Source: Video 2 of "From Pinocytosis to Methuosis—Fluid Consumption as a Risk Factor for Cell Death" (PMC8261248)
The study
This is a review, not a single experiment. The authors discuss how cells take up extracellular fluid by pinocytosis, and how ion and water transport set the volume of the cell and of its internal vesicles. They include their own live-cell video microscopy as illustration.

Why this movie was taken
Its caption says only that it is a close-up of Supplementary Video 1, which shows a section of a multinucleated giant cell from a rat non-parenchymal hepatic cell line, putatively immortalized monocytes (Kupffer cells). No treatment is mentioned. The image is a single greyscale panel; no fluorescent marker is mentioned, and it looks like phase contrast, though the paper does not name the optics. No clock, scale bar or labels are visible in the first and last frames. The related still figure covers about 20 min, with a 10 µm scale bar, but the interval and scale of this close-up are not stated.

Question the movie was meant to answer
What can be seen at the edge and in the cytoplasm of a living giant cell over time as it takes up fluid?

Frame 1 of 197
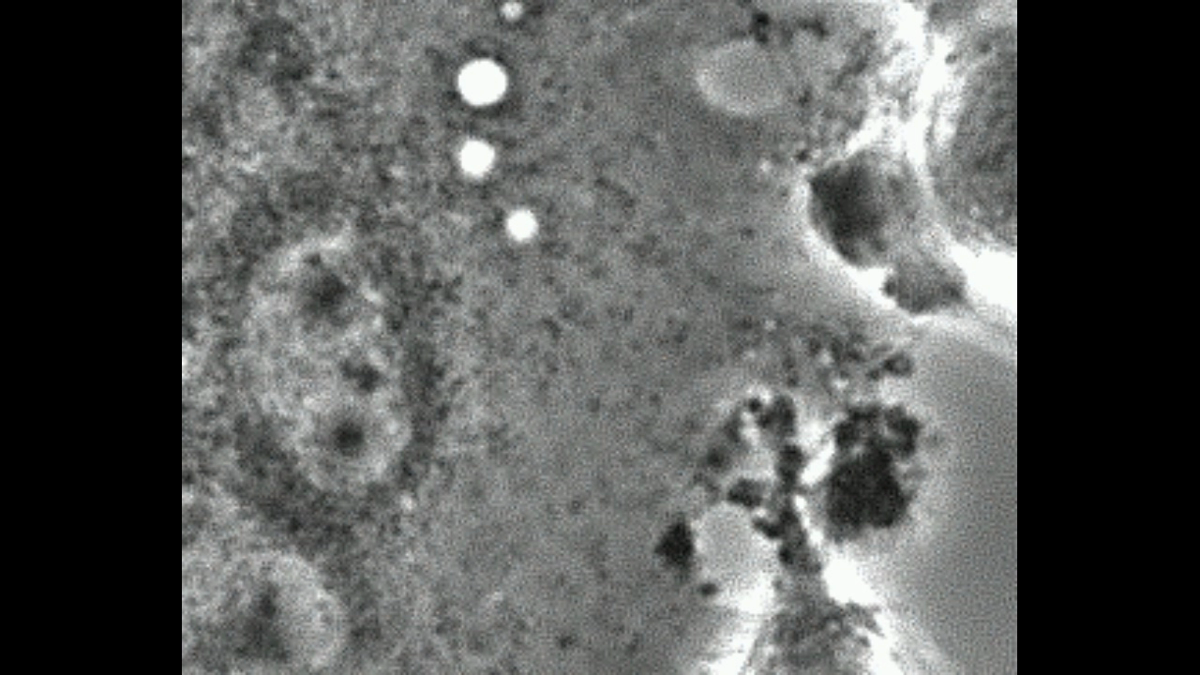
This is the margin of a multinucleated giant cell, probably formed by fusion of Kupffer-like macrophages. Two of its nuclei, one containing several dark nucleoli, lie in finely granular cytoplasm rich in organelles, which thins toward the free edge. From other macrophages we know that actin pushes the edge membrane into ruffles, which fold over and fuse to trap medium in macropinosomes. These vesicles then move inward, lose their actin, and shrink, fuse or swell as ions leave or enter and water follows by osmosis. The movie asks how such uptake unfolds at the edge and in the cytoplasm, with no stated treatment.

The giant cell is not alone: two smaller neighbouring cells, ringed by bright phase halos, press against its margin, one by its rounded body and one by a tapered process. The dark, lobed masses between them are probably thick, protein-dense ruffles, but those touching a neighbour may be that cell's own processes. Two large pale compartments here have the same grey as the medium outside, so they are probably gaps or inlets at the margin between the cells; a still cannot show whether they are sealed. The very bright, sharply round bodies deeper in, about 2 to 3 µm across, could be fluid vacuoles or refractile lipid droplets. Whether they shrink or merge will help distinguish these. Uptake itself cannot yet be claimed from a still image.

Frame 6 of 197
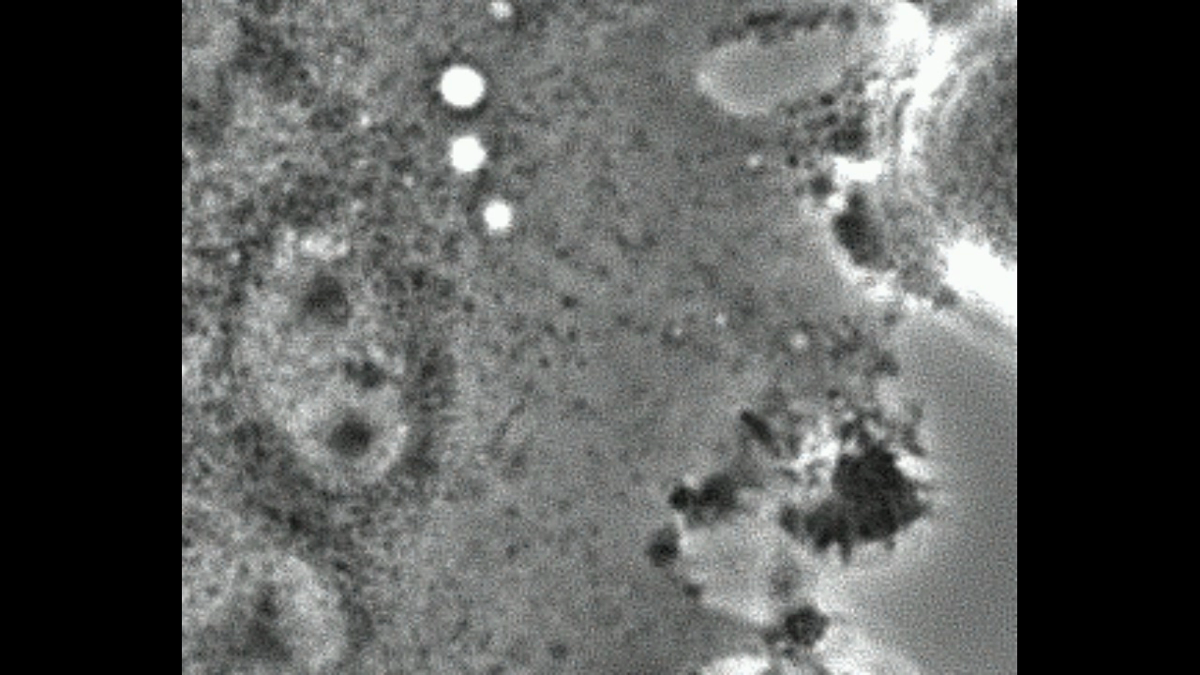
The giant cell loses contact with a neighbour while rebuilding its own margin, and its interior stays comparatively steady. The tapered process of the neighbouring cell has pulled back from the edge in a single step, and the column of dark lobes at its tip has largely dispersed. The dark lobed mass by the medium has meanwhile become a jagged, spiky sheet, which favours a living, actin-driven ruffle over adherent debris. Actin was probably disassembling in some folds and polymerising in others, but the steps between are missing. A smooth dark lobe farther along has also shrunk; it lies against the second neighbour, so it may belong to either cell.

The pale compartment beside the ruffles has widened and lost its clear outer border, as expected now that the neighbour's process, which had walled it off, has withdrawn. This suggests a medium-filled gap between cells rather than a swelling vacuole. The other compartment has lengthened toward the margin; whether it is sealed is not shown.

The bright round bodies shift slightly toward the larger nucleus without merging. The largest narrows by about a tenth while staying sharp, a first hint that it holds fluid, although one step cannot settle this.

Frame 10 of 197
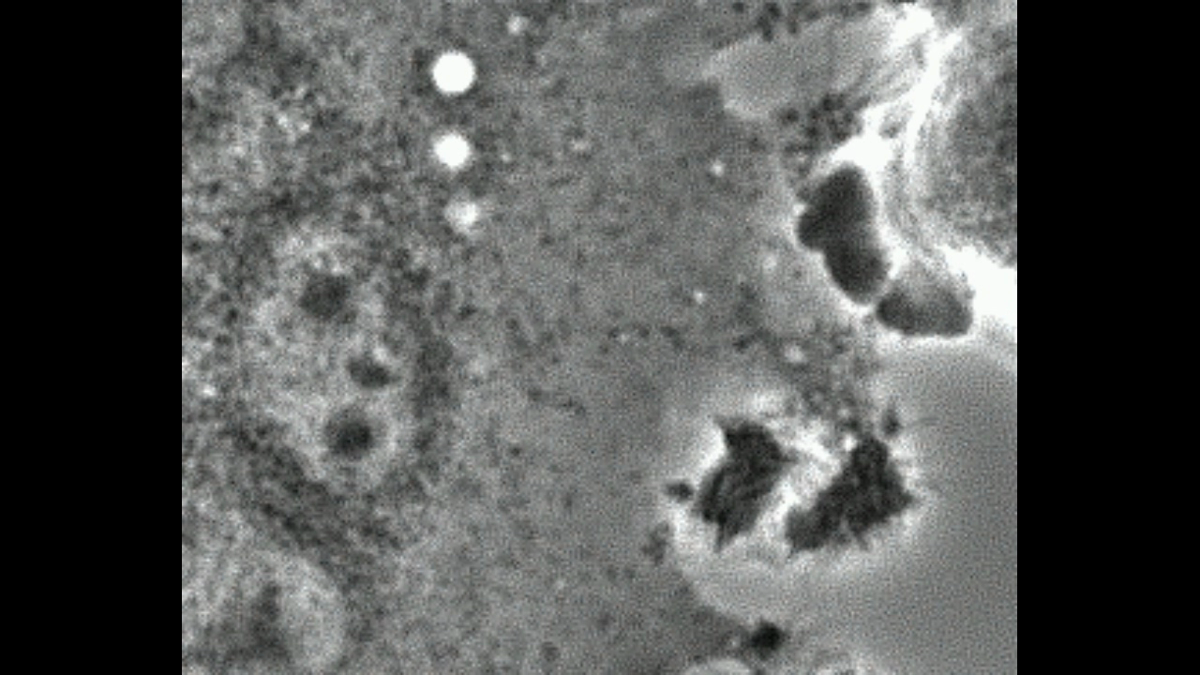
The giant cell's margin reorganises again, in another single step, while the nuclei and most of the cytoplasm stay nearly unchanged. The spiky sheet has given way to two separate jagged, dense masses, one at the edge and one farther in, where smaller dark lobes had lain. Their pointed fringes suggest ruffles stiffened by actin bundles, though whether the sheet split or a second fold rose separately was not captured. Farther along, a small lobe has become large, smooth, rounded lobes wedged against the neighbouring cell. They lack the spikes of the giant cell's ruffles and resemble smooth lobes that this neighbour carries elsewhere, so they may be its blebs or thick folds rather than the giant cell's.

The pale compartment beside the jagged masses now merges with the medium without a visible border, favouring an open pocket over a sealed vacuole, although phase halos blur this boundary. The other compartment has lost its smooth, rounded inner end, so it too is changing shape. No closure is visible.

Of the bright bodies, the one nearest the nucleus has faded and blurred, by shrinking or leaving focus; none has merged.

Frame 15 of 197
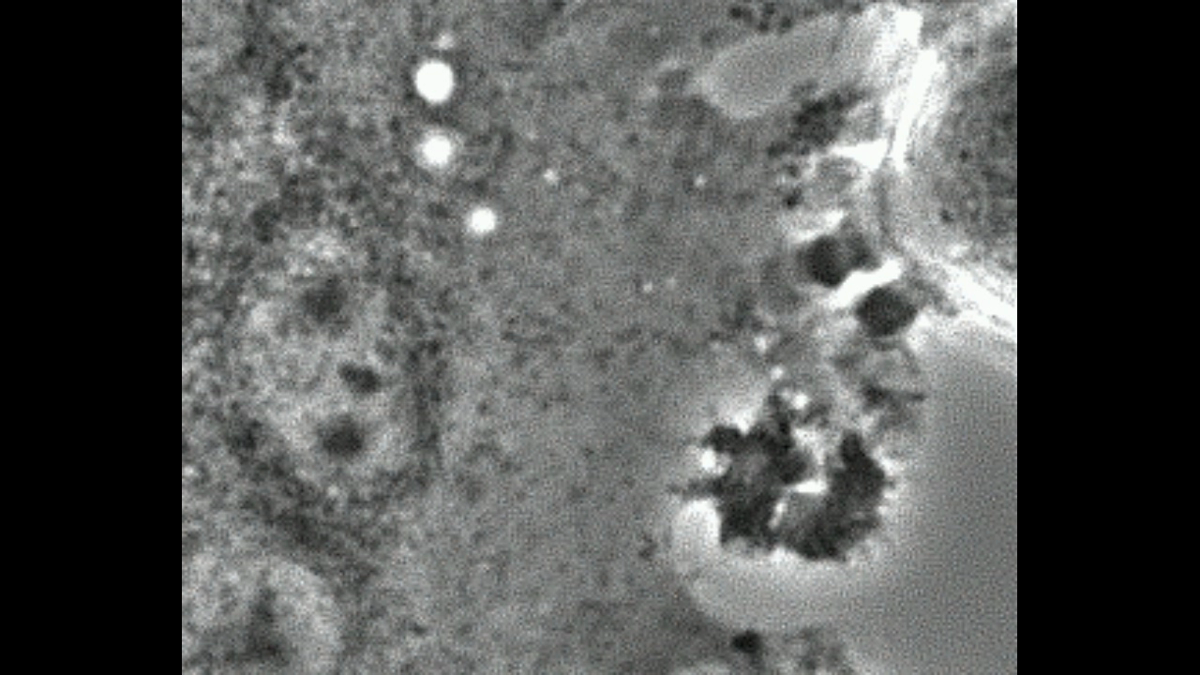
The giant cell has gathered its jagged ruffles into a more continuous, crown-like fold. The two dense masses now nearly join around a bright, narrow gap, which would suit a cup closing over medium, although neither closure nor a pinched-off vesicle is visible. Small bright spots lie among and just behind the folds; they could be new macropinosomes or merely gaps between ruffles.

Farther along, the large smooth lobes against the neighbouring cell have shrunk to two small ones, with a thin, streaked veil beyond them. Their rapid rise and loss fits either blebs retracting as the cortex contracts or ruffles collapsing as actin disassembles, and the neighbour may be the cell responsible.

The elongated pale compartment has regained a rounded inner end, while the pocket around the crown still grades into the medium, so it probably remains open.

The bright body nearest the nucleus is sharp again and has shifted toward the margin, while its two neighbours moved the other way. If it is the same body, its fading one step ago was probably loss of focus, not shrinkage.

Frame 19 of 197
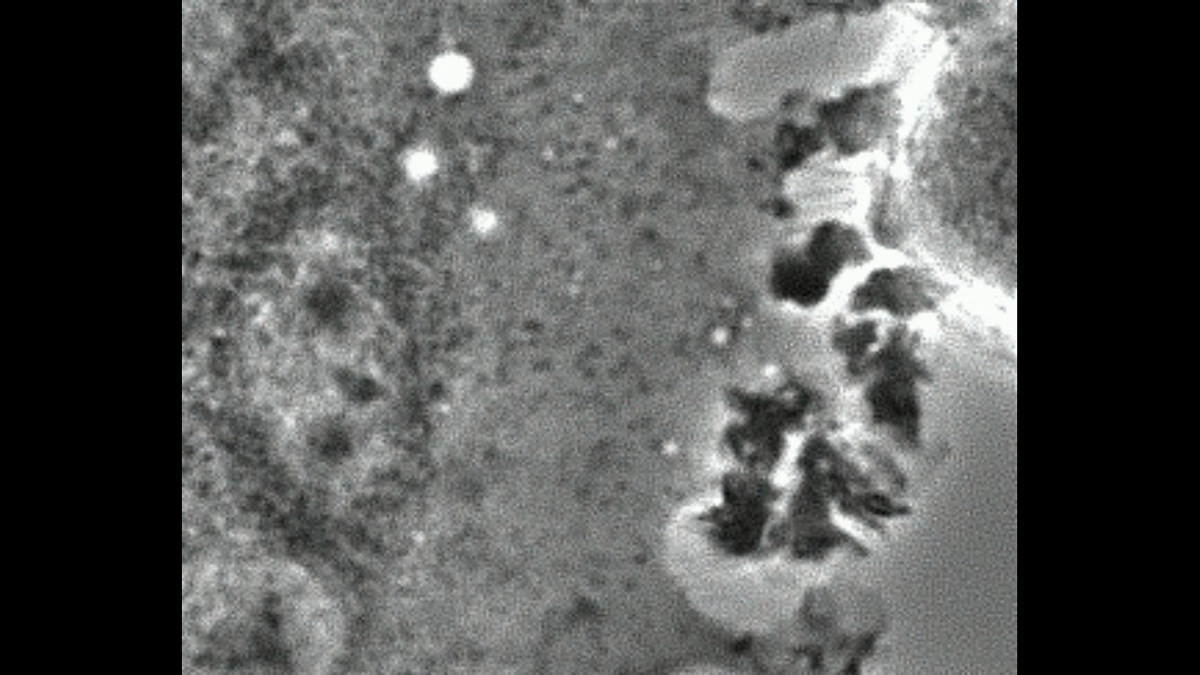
The giant cell has broken up its crown-like fold rather than visibly closing it into a cup. Separate spiky folds now flank an open bright cleft, and a streaked, pointed fringe reaches toward the medium. This weakens the idea of closure, though a vesicle could have pinched off unseen within this single step. Ruffling has also spread: dense folds stand where the margin was a thin veil. Such patchy growth and collapse suggests local cycles of actin assembly and disassembly, probably driven by Rac and phosphoinositide signals, as in other macrophages. The smooth lobes beyond, against the neighbouring cell, have enlarged again and may be that cell's.

A new grey lobe with dark tips now partly screens the pocket's mouth from the medium. It lies at the tip of the other neighbour, which had withdrawn its process from here, so that cell may be reaching back; no seal is shown. A few small bright spots lie just inward of the folds; they may be young macropinosomes, but none can be traced to a particular fold.

Two of the three bright bodies moved in different directions while the third barely moved, so they probably move individually rather than with bulk cytoplasm.

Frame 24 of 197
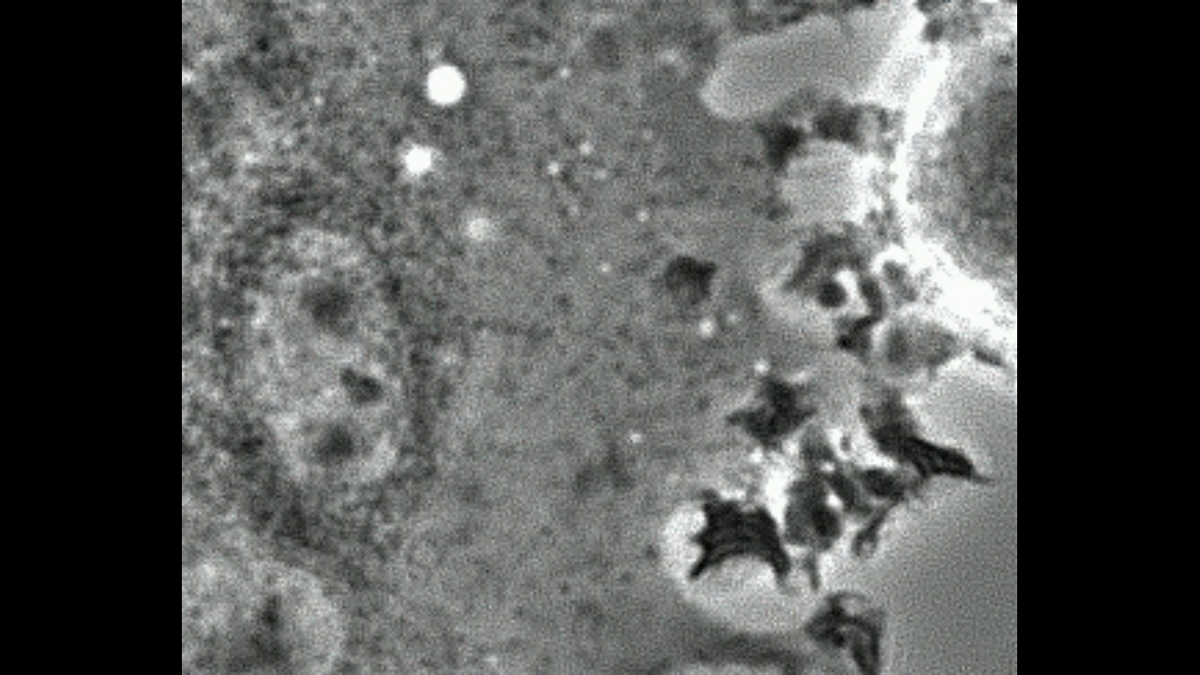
The giant cell is reshaping its ruffles into taut, webbed folds, again in one step, with no closed cup visible. The fold beside the pocket now has spikes joined by concave, scalloped edges, and another tapers to a point over the medium. Such shapes suggest membrane stretched between stiff actin ribs, though actin is not labelled. The two smooth lobes against the neighbouring cell have given way to a curled, open fold around a small dark knob. The grey lobe at the pocket's mouth has become a compact dark fold that a thin strand seems to join to the other neighbour, so it may be that cell's process; a clear gap beside it leaves the pocket open.

A new dark, angular patch stands well inward of the margin, probably a ruffle on the cell's upper surface, though a dense body coming into focus is possible.

Three small bright spots behind the folds have all moved inward by roughly 1 to 2 µm, if they are the same bodies, as young macropinosomes would, but their origin was not captured. The bright body nearest the nucleus has dimmed again, by defocus or shrinkage.

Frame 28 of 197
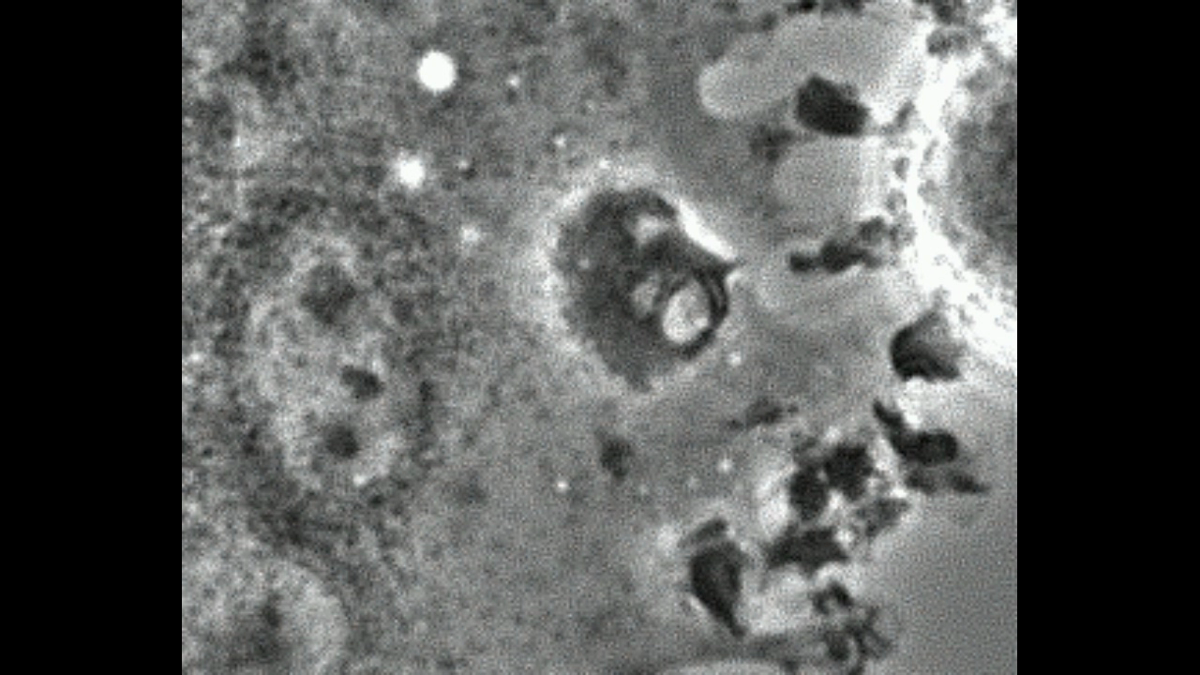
The giant cell has raised a large ruffle on its upper surface, well inward of the margin, so macropinocytic folding is not confined to the edge. The small angular patch has been replaced, in one step, by a broad, thick, haloed sheet with a frayed border. This favours a dorsal ruffle over a dense body coming into focus, and no neighbouring cell lies over this spot. Within it, curved dark folds enclose a round pale area, with smaller ones nearby. These look like cups around medium, or newly sealed macropinosomes; only their persistence after the ruffle subsides would show uptake.

The margin meanwhile exchanges some folds for others and stays about as densely folded as before, so the dorsal ruffle adds to edge ruffling rather than replacing it. The webbed fold has contracted to a smooth teardrop, the star-shaped one is now a faint streak, and the curled fold has gone, while compact new folds stand beside the neighbouring cell. The pocket beside the webbed fold has narrowed, with grey cytoplasm where its inner end lay, whereas a dense fold now crosses the elongated compartment. The bright body nearest the nucleus has faded further.

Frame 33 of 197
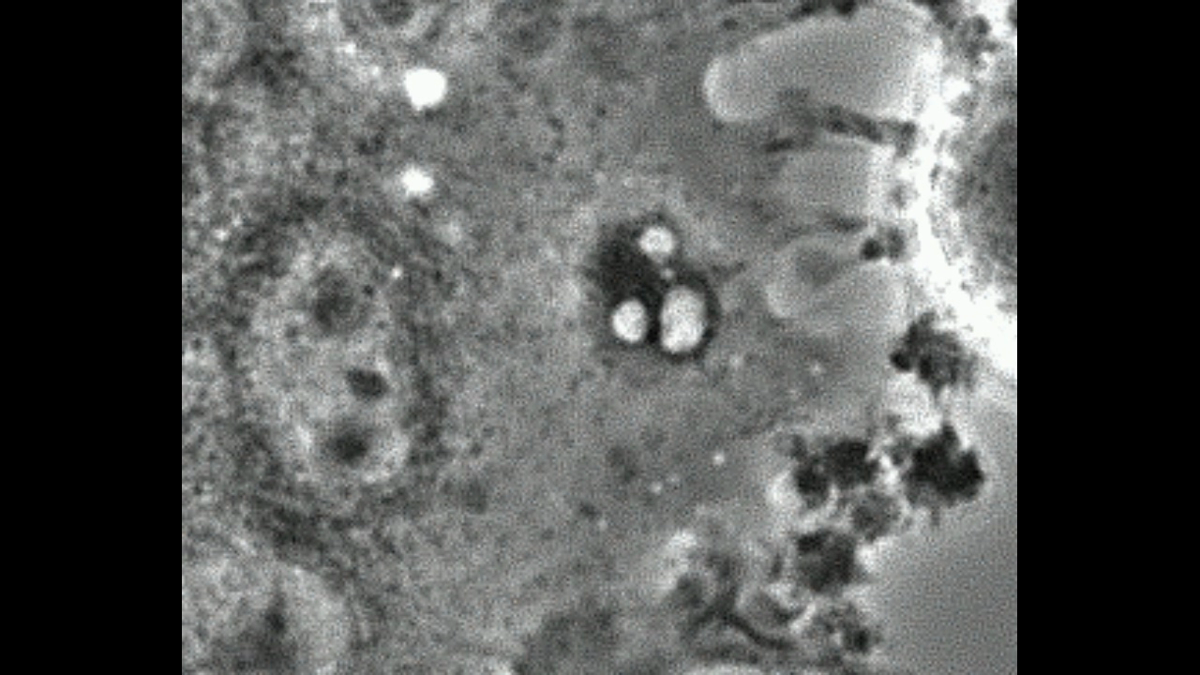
The giant cell appears to have taken up medium through its dorsal ruffle. The broad, haloed sheet has collapsed in one step to a compact dark patch, leaving three sharply rounded bright vacuoles where curved folds had enclosed pale areas. Their persistence as the ruffle subsides favours sealed macropinosomes over open cups, although closure was not captured and dense material still surrounds them. That rim is probably residual folded membrane and cytoplasm, perhaps still rich in actin. The largest vacuole is slightly waisted, and a tiny one lies between it and the uppermost; fusion is possible but not shown. Rounding would follow naturally once membrane closes around fluid, so swelling need not be invoked.

The margin keeps cycling: the fold crossing the elongated compartment has collapsed to thin streaks, the smooth teardrop has given way to tangled, low folds, and a dense spiky ruffle has risen at the outer edge. Another pale pocket by the margin now shows a clearer rounded inner end, but sealing there remains unproven.

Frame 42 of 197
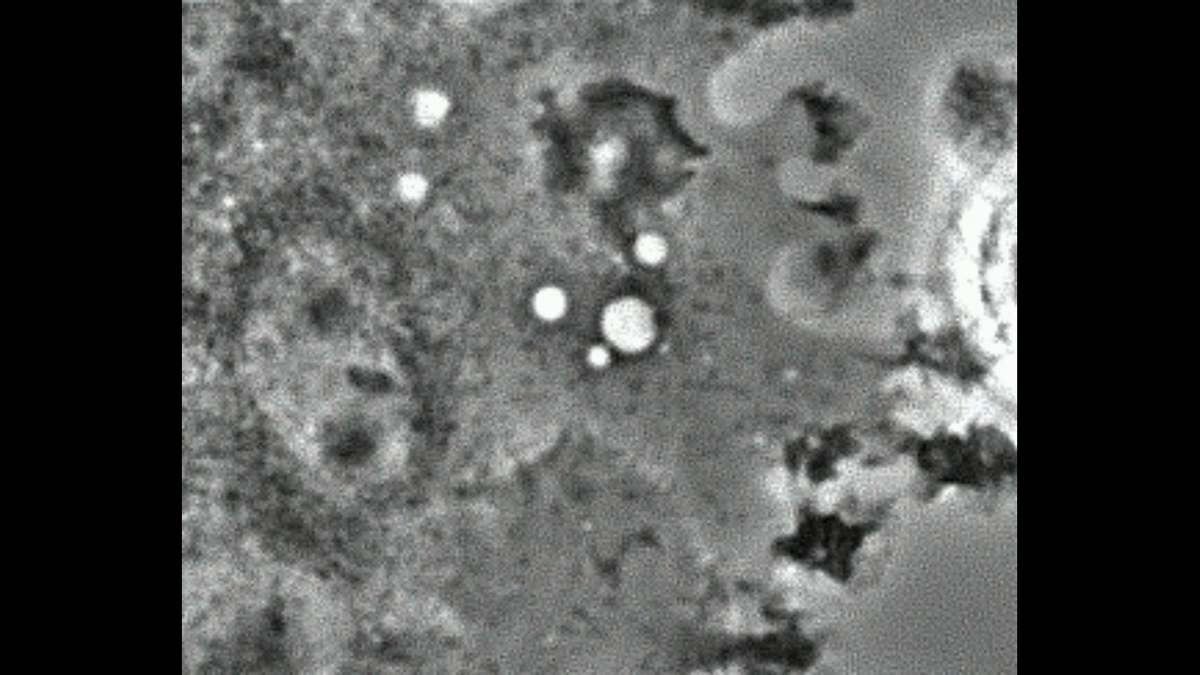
The giant cell is carrying newly swallowed medium inward, which strengthens the case that the dorsal ruffle closed. The bright vacuoles persist while their dense surround first thins, then almost disappears, consistent with macropinosomes shedding actin and residual folds. One smaller vacuole moves toward the larger nucleus first and the largest follows in the next step, perhaps along microtubules by dynein, as in other cells. The largest loses its waist and broadens to a smooth oval, then becomes a smaller sphere nearly 3 µm across. Fusion of two compartments followed by ion and water efflux would explain this, but so would simple rounding or tilting.

A new spiked, ring-shaped dorsal ruffle now surrounds a pale centre beside the uppermost vacuole, perhaps the next cup.

From another part of the margin, a smooth, granule-poor dome with a sharp front spreads inward, its front gaining about 5 µm in one step. It is probably a flat, actin-rich fold or wave sweeping the upper surface, or organelle-poor cytoplasm pushed inward; it leaves no vacuole here.

The neighbouring cell has moved off the margin, and the pale compartments it had covered now merge broadly with the medium, so they are open inlets, not vacuoles.

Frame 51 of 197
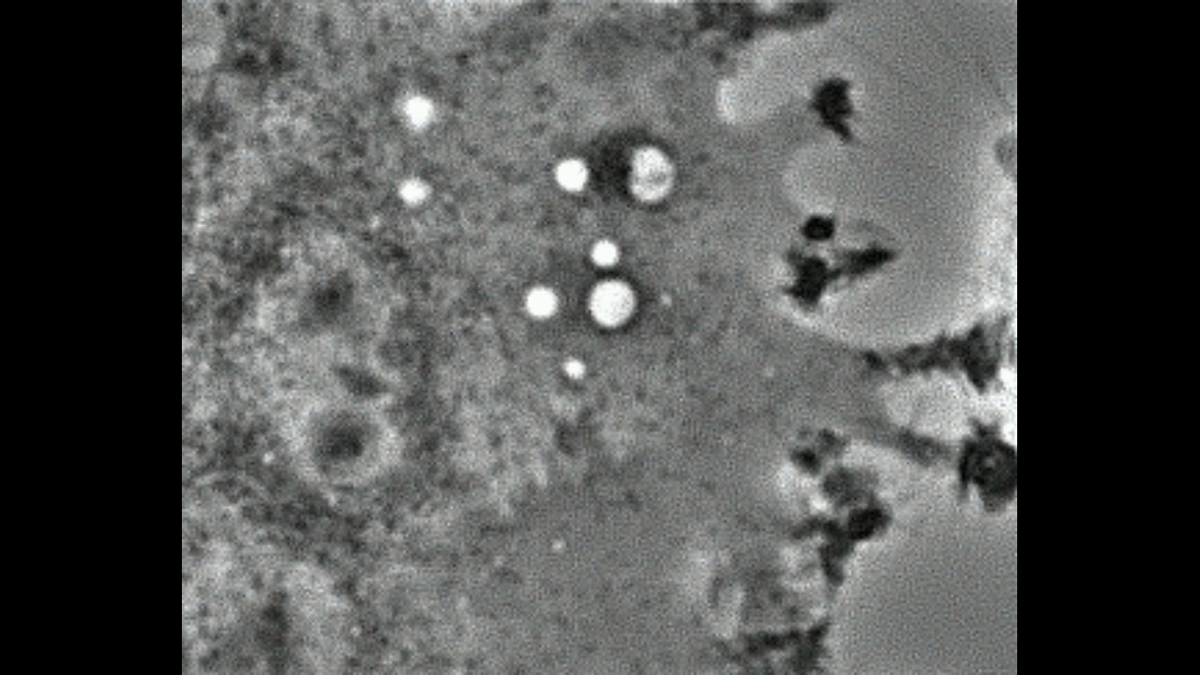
The giant cell appears to complete a second round of uptake on its upper surface, supporting the idea that the spiked ring was the next cup. The dorsal ruffle first contracts into a compact mass around several small pale chambers. In the next step it collapses, leaving two bright vacuoles on either side of a dense remnant. Actin probably drew the folds together and then disassembled after the membrane sealed, although closure falls between steps. The larger new vacuole is mottled by a grey band, perhaps two compartments touching or fusing, or a residual fold lying over it.

The earlier vacuoles persist and mostly move toward the nuclei. The largest loses about a tenth of its diameter as its dense surround thins, which fits ions and water leaving, though a focus change could contribute. Its tiny neighbour moves away, so those two have not fused. The bright bodies deeper in resemble the new vacuoles, and the surviving two are now about a third narrower than at the start, so they are probably older macropinosomes rather than lipid droplets.

The smooth front spreading in from the margin slows near the larger nucleus and blurs into the granular cytoplasm without leaving a vacuole. At the margin, folds condense into compact knobs and a pointed spur, while the inlets stay open.

